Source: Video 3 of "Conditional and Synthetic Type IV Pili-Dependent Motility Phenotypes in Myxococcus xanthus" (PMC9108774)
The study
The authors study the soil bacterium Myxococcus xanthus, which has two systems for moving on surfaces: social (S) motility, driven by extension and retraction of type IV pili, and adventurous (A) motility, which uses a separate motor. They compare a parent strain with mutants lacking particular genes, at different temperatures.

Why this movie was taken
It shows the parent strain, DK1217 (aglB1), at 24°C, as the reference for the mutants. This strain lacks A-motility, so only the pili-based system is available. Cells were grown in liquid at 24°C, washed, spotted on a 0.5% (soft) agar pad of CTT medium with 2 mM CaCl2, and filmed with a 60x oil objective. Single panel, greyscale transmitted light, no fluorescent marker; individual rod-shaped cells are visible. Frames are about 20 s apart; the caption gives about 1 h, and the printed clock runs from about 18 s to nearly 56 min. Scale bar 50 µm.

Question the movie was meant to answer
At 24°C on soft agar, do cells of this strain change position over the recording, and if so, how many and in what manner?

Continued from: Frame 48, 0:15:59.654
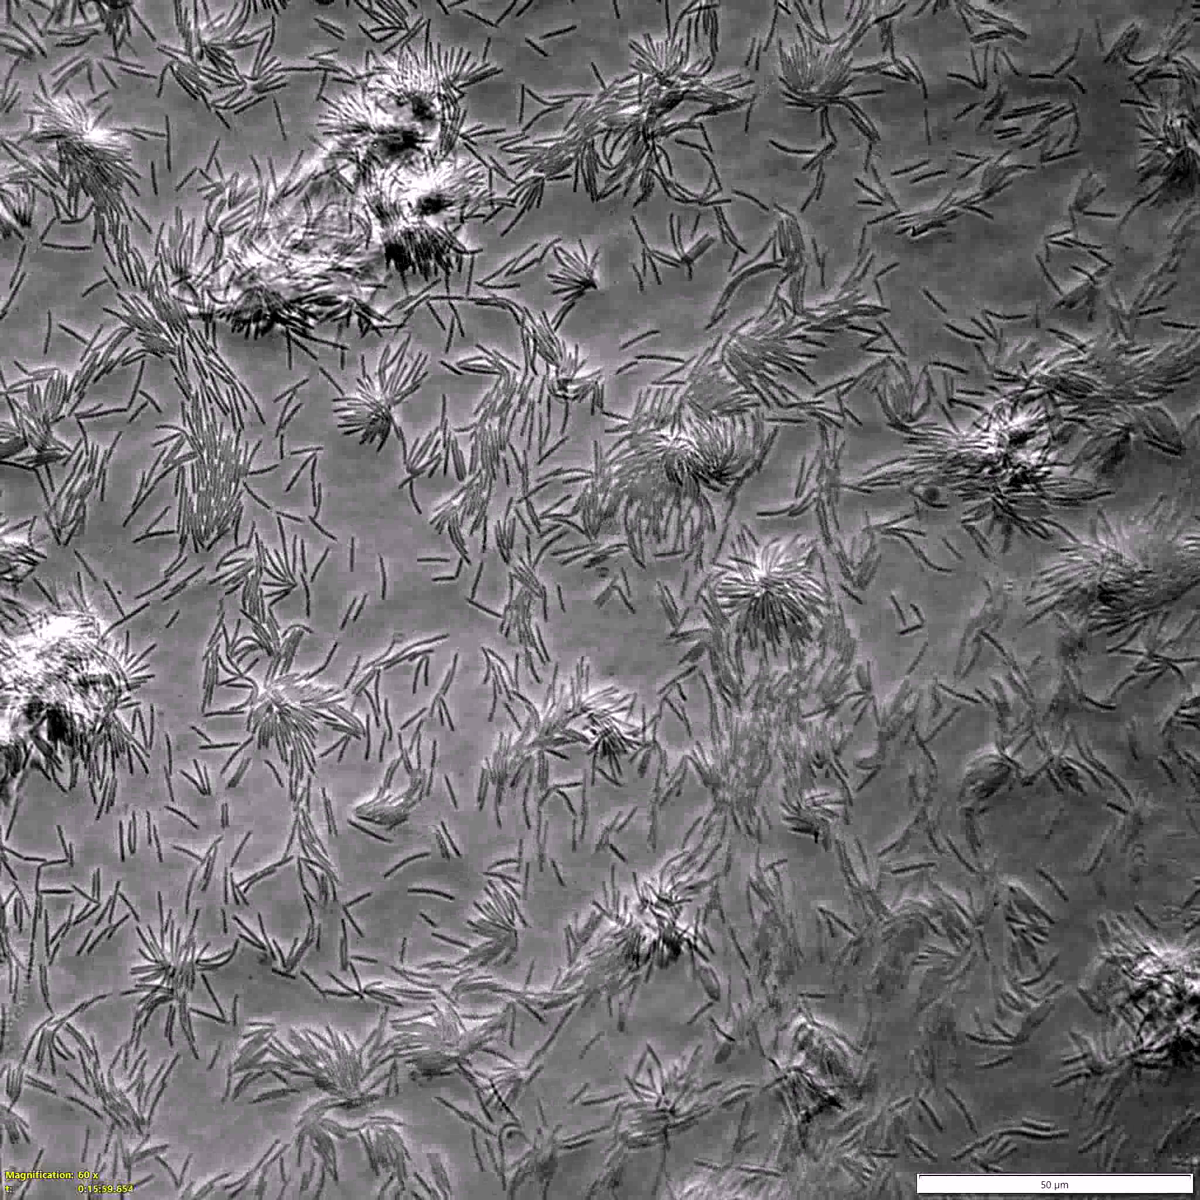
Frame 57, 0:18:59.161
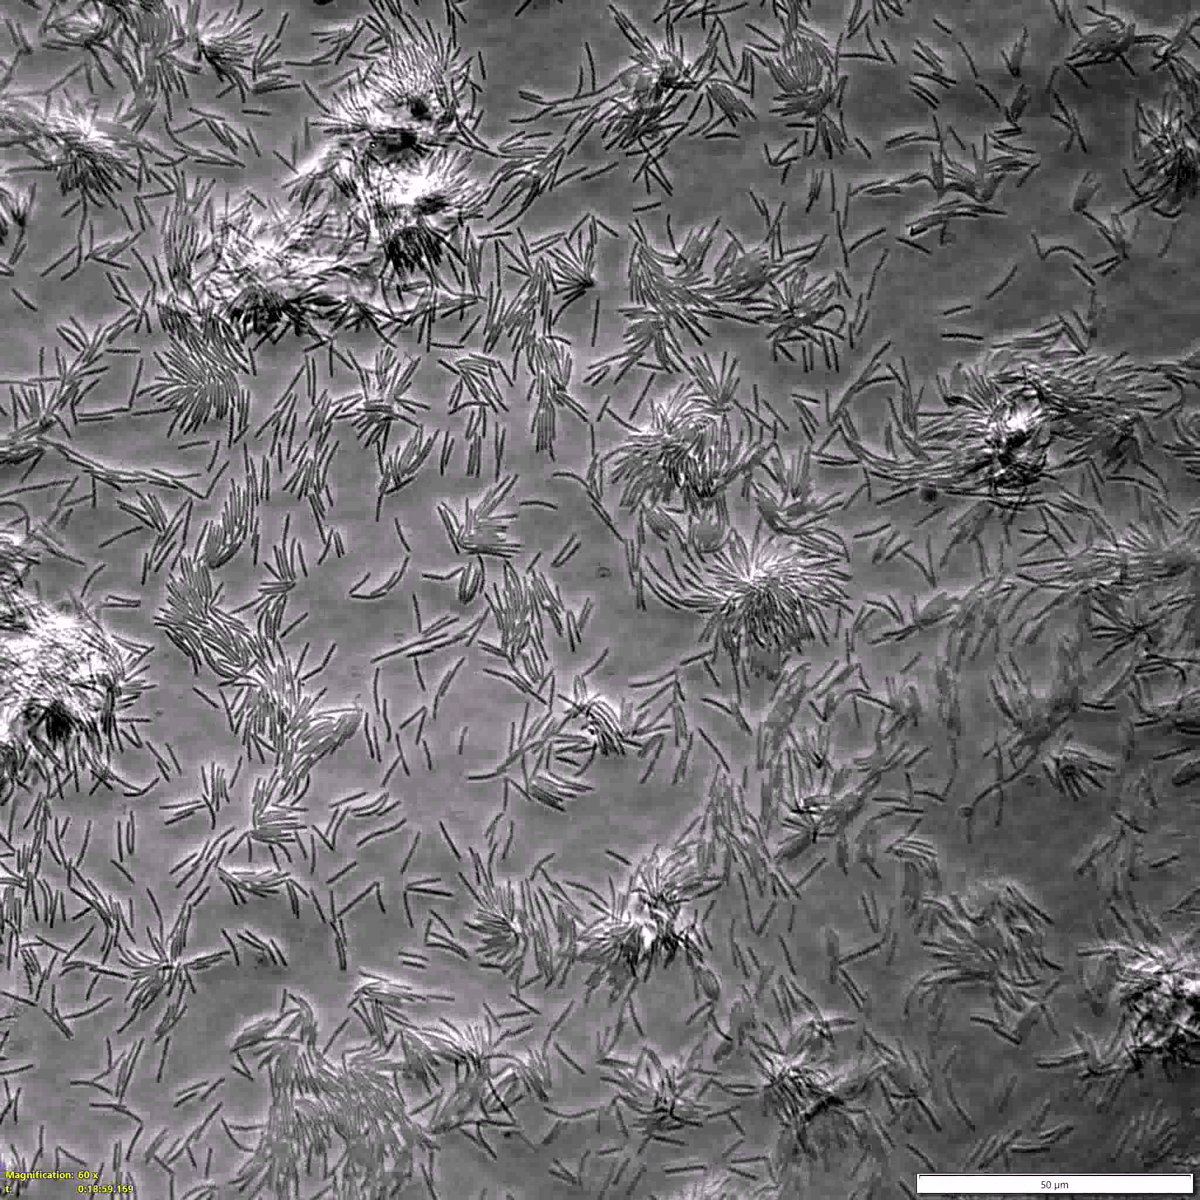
The pili-driven cells keep trading between hubs: streams break, and their pieces end up beside different hubs. The long column below the large upper clump first tightens, then divides. Its upper cells end as a compact fan against the clump, while bundles now lie around the star to the right of the left-edge clump. Probably retraction at both ends overloads a weak middle, though reversals could also split a stream.

Between the clumps, the fan above the curled star contracts in the first minute or so, parts from it and shifts away, then opens into a loose band. The star below keeps its centre while its flank gains long, curved rows of cells and the loose band beneath thins. A small fan also gathers beside it, at the tip of an arm from the right-hand clump, suggesting cell exchange between hubs.

Near the lower edge, a dome-shaped sheet appears and spreads upward among the neighbouring fans. The small fan under the upper clump still holds its place as more cells gather beside it.

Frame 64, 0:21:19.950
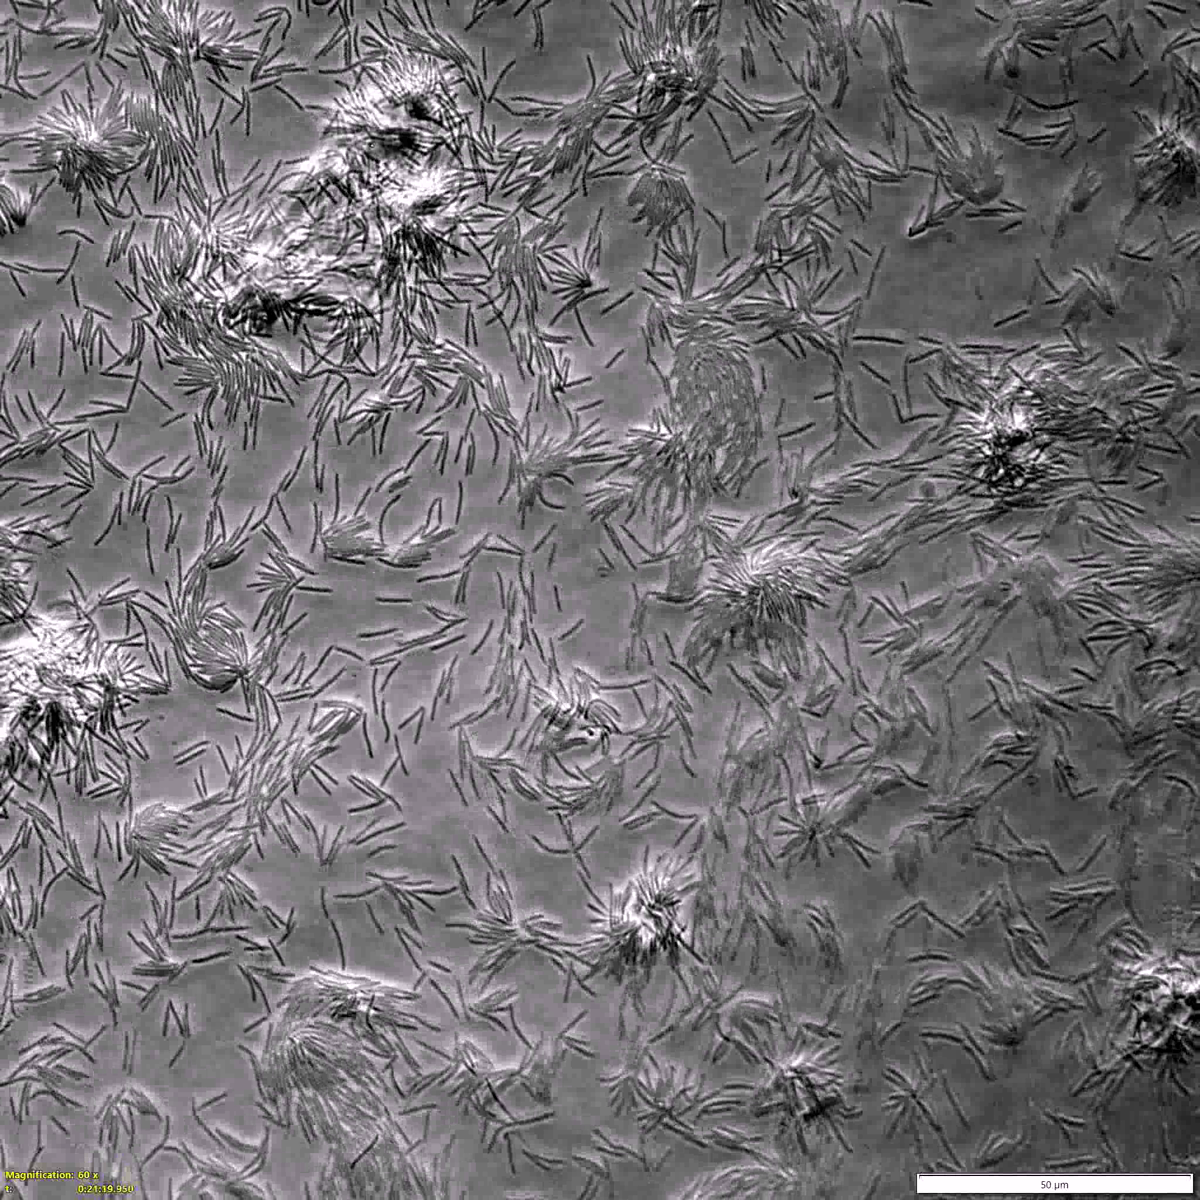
The pili-driven cells now unroll one hub into a bridge. Above the star between the clumps, the curled star keeps its core for the first minute, then opens on one side: its cells spread upward as a dense, single-layered sheet until they meet the loose band above. From its flank an arm reaches toward the large upper clump and meets cells streaming the other way in a small new fan. The right-hand clump's curved arm gives way to straighter streams running to the star, which stays put. Straight, aligned bridges suggest cells pulled from both ends, though cells may simply be travelling along them. A hub can thus release its cells, so its hold is not fixed.

Next to the left-edge clump, the column that now runs through the former star tears: its upper part curls into a compact fan, which takes in a bundle from above within about a minute, while its lower part stretches into a diagonal stream. A loose column later reaches back out from the fan. Nearby, a small fan unfolds into a band, shifts roughly 10 µm and splits in two. Such reversals fit pole switching or a stronger opposing pull, so the network keeps rebuilding without settling.

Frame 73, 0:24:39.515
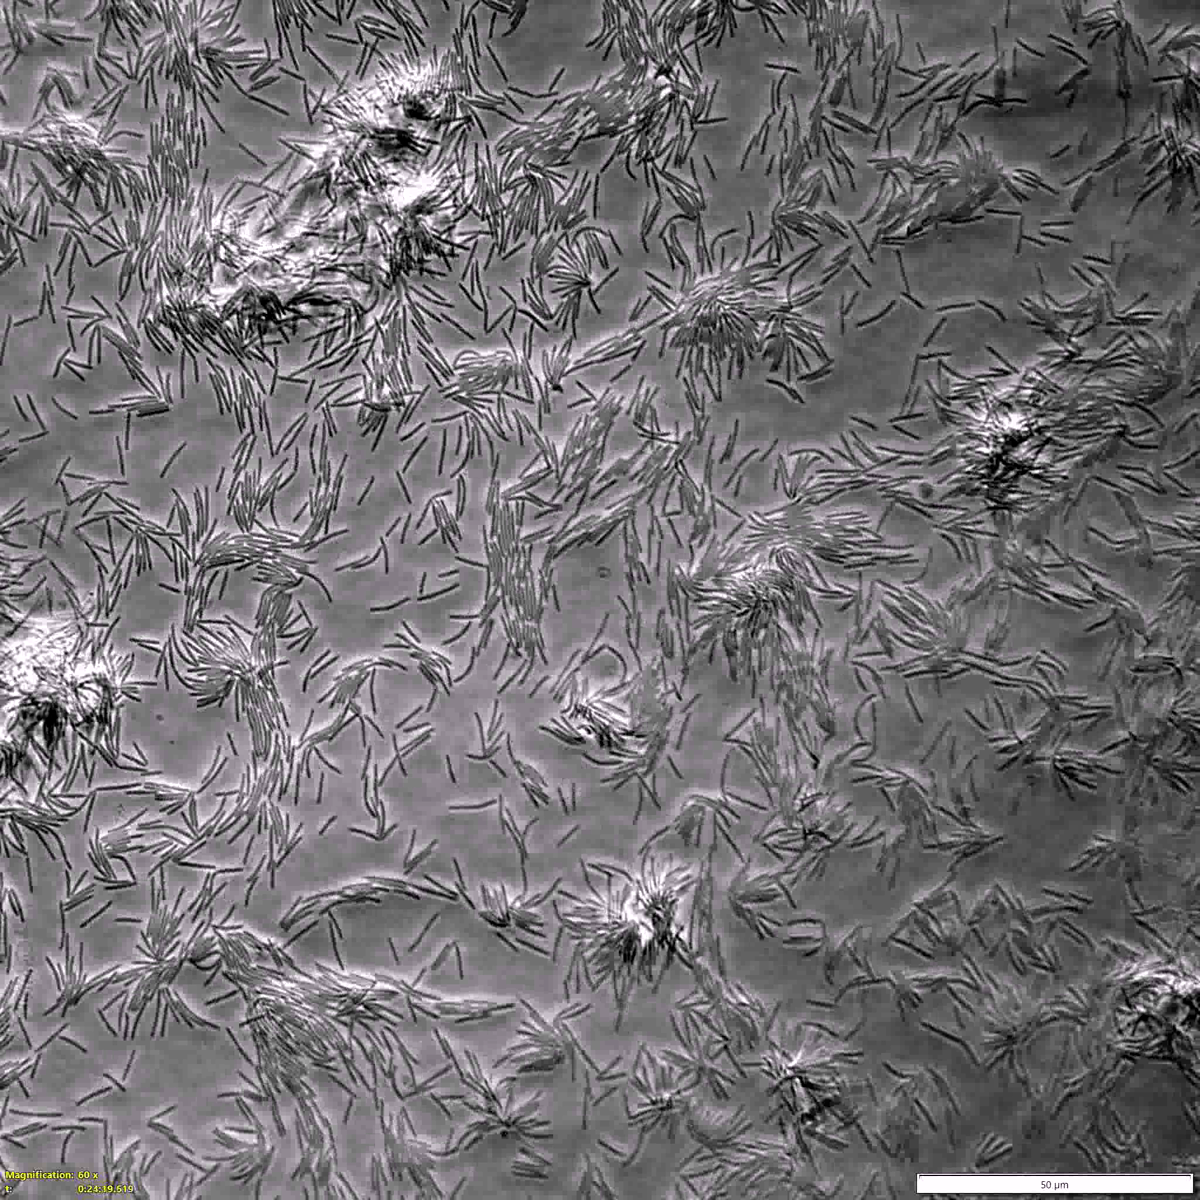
The pili-driven cells in the bridge above the star between the clumps now collapse toward one end. The dense sheet rounds up within the first minute, draws away from the star and becomes a compact new hub about 15 µm farther up, its cells fanning from a common centre. It then holds its place for over a minute. Probably the upper group's pulls won once contacts with the star failed, so a bridge can feed cells into one hub rather than sit balanced between two.

In the gap left behind, the small fan near the upper clump curls into a curved raft, moves away from the clump and opens into a long column, joined to the new hub by loose diagonal streams. The star itself stays put but trails a column from its opposite side. Near the lower edge, the dome-shaped sheet loosens into streams, and a long arched stream forms toward the neighbouring hub. The small fan under the upper clump still keeps its centre, so anchoring and rapid regrouping continue side by side.

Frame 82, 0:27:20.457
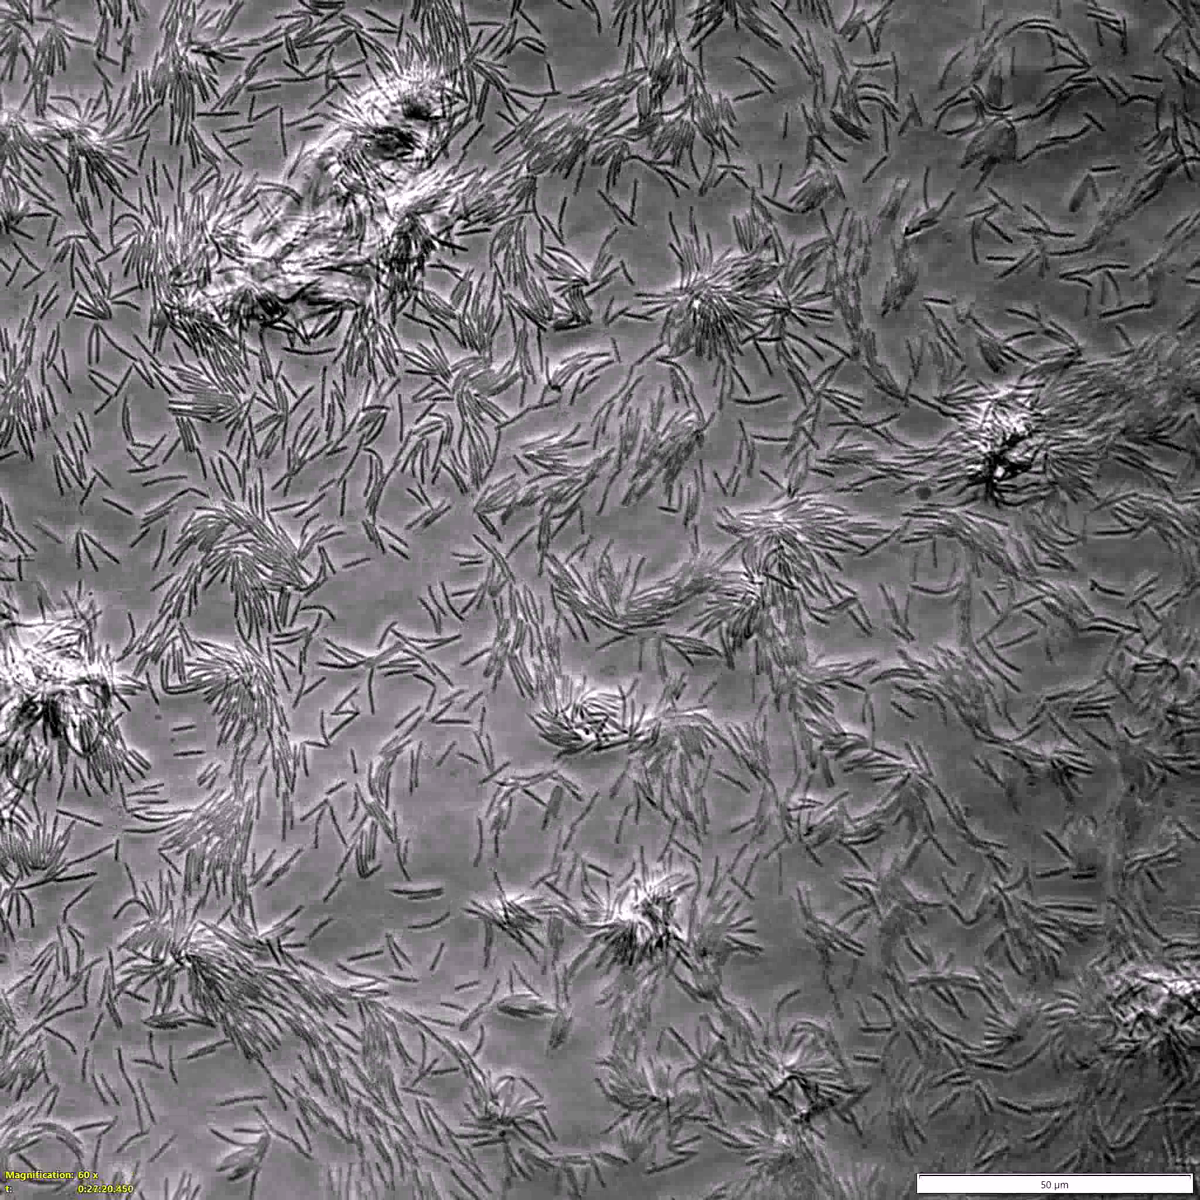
The pili-driven cells again turn open ground into bridges, now toward the right-hand clump. The raft to the right of the recently formed hub first stretches into a curved strand, then loosens; over the last minute or so its cells run down as a long, loose column that nearly reaches the clump. Isolated cells already scattered in that gap may have served as stepping stones, offering pili successive anchors, though exopolysaccharide left on the agar could do the same.

The hub itself keeps its centre and rounds into a fuller star, supporting the idea that balanced pulls or firm adhesion hold it. The older star below also stays put while growing a curved arm over 30 µm long on its far side. Nearby, the long column shifts down and links to the small, bright curled group below it, while the diagonal streams above draw into a compact raft and then loosen again. Near the lower edge, the arched stream disappears early, and a broad sheet of aligned cells stretches toward a neighbouring hub.

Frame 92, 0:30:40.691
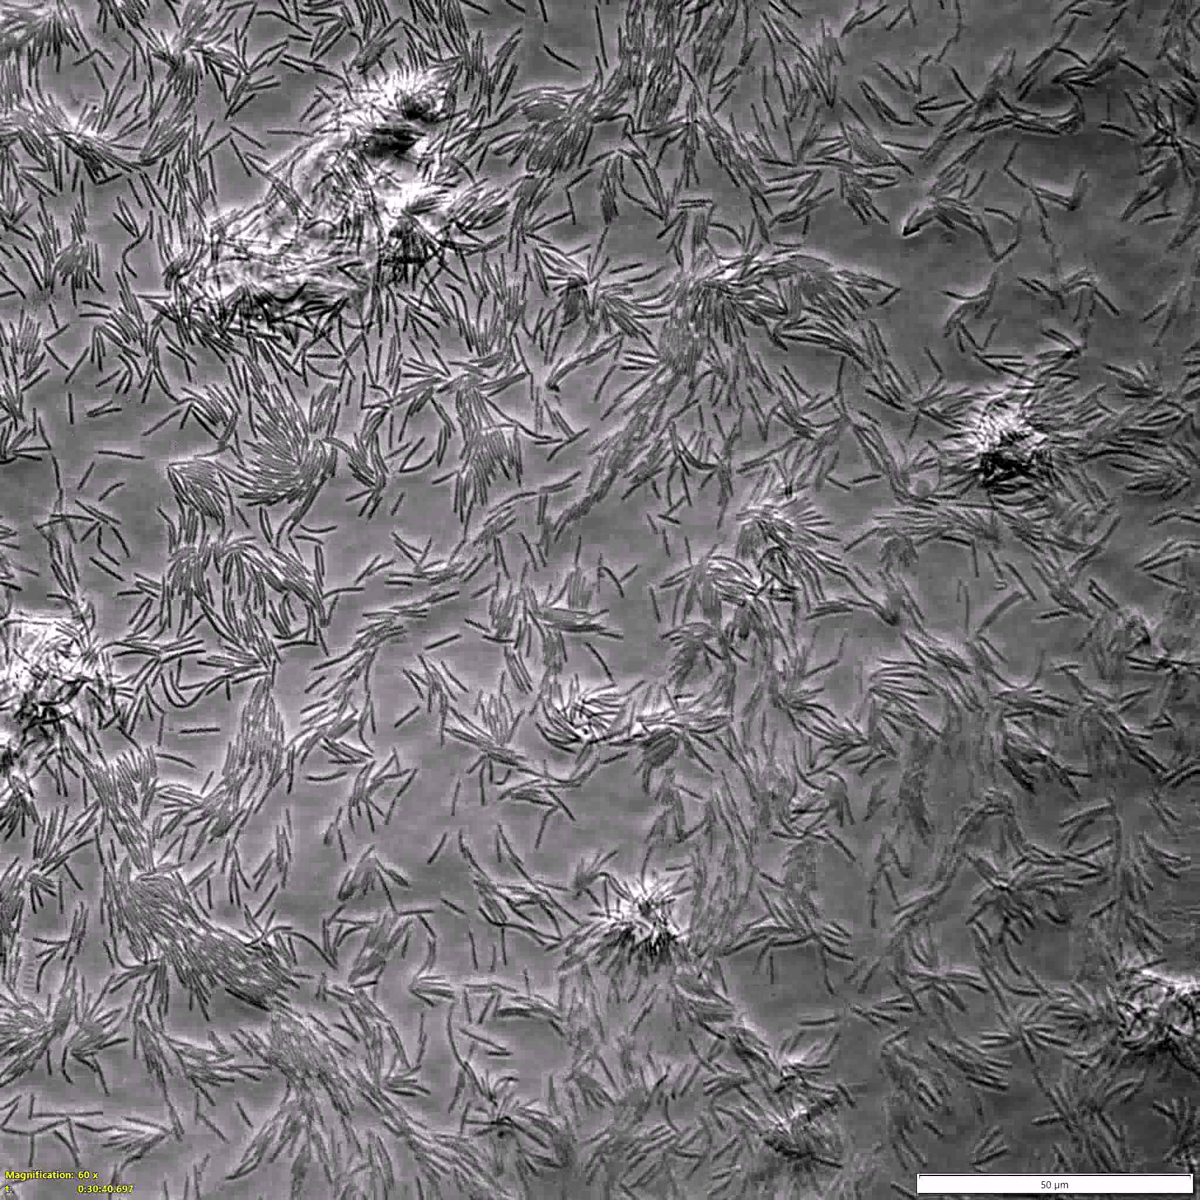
The pili-driven cells now dismantle some long-lived groups. Under the upper clump, the small fan that kept its place since about 13 minutes has lost its radial form, leaving scattered cells around its old centre. A separate, larger fan swells below the clump's other end and slides roughly 15 µm away from it, toward the star beside the left-edge clump. I can't tell whether cells from the small fan join it. The small fan's hold was thus temporary, which favours balanced pulls over permanent adhesion, though exopolysaccharide bonds could also fail.

The star responds as the large fan approaches: its cells straighten into an inverted V, whose tip reaches the fan after about two minutes. The contact then gives way, leaving a small upper fan and an arch below. Probably retraction from both sides overloaded the joint.

Between the clumps, the older star loses its curved arm within about two minutes but keeps a compact core. In the last 40 seconds or so, loose cells and bundles line up from near the left-edge clump toward the newer hub, a discontinuous chain about 100 µm long, so local contacts can organise cells over many cell lengths.

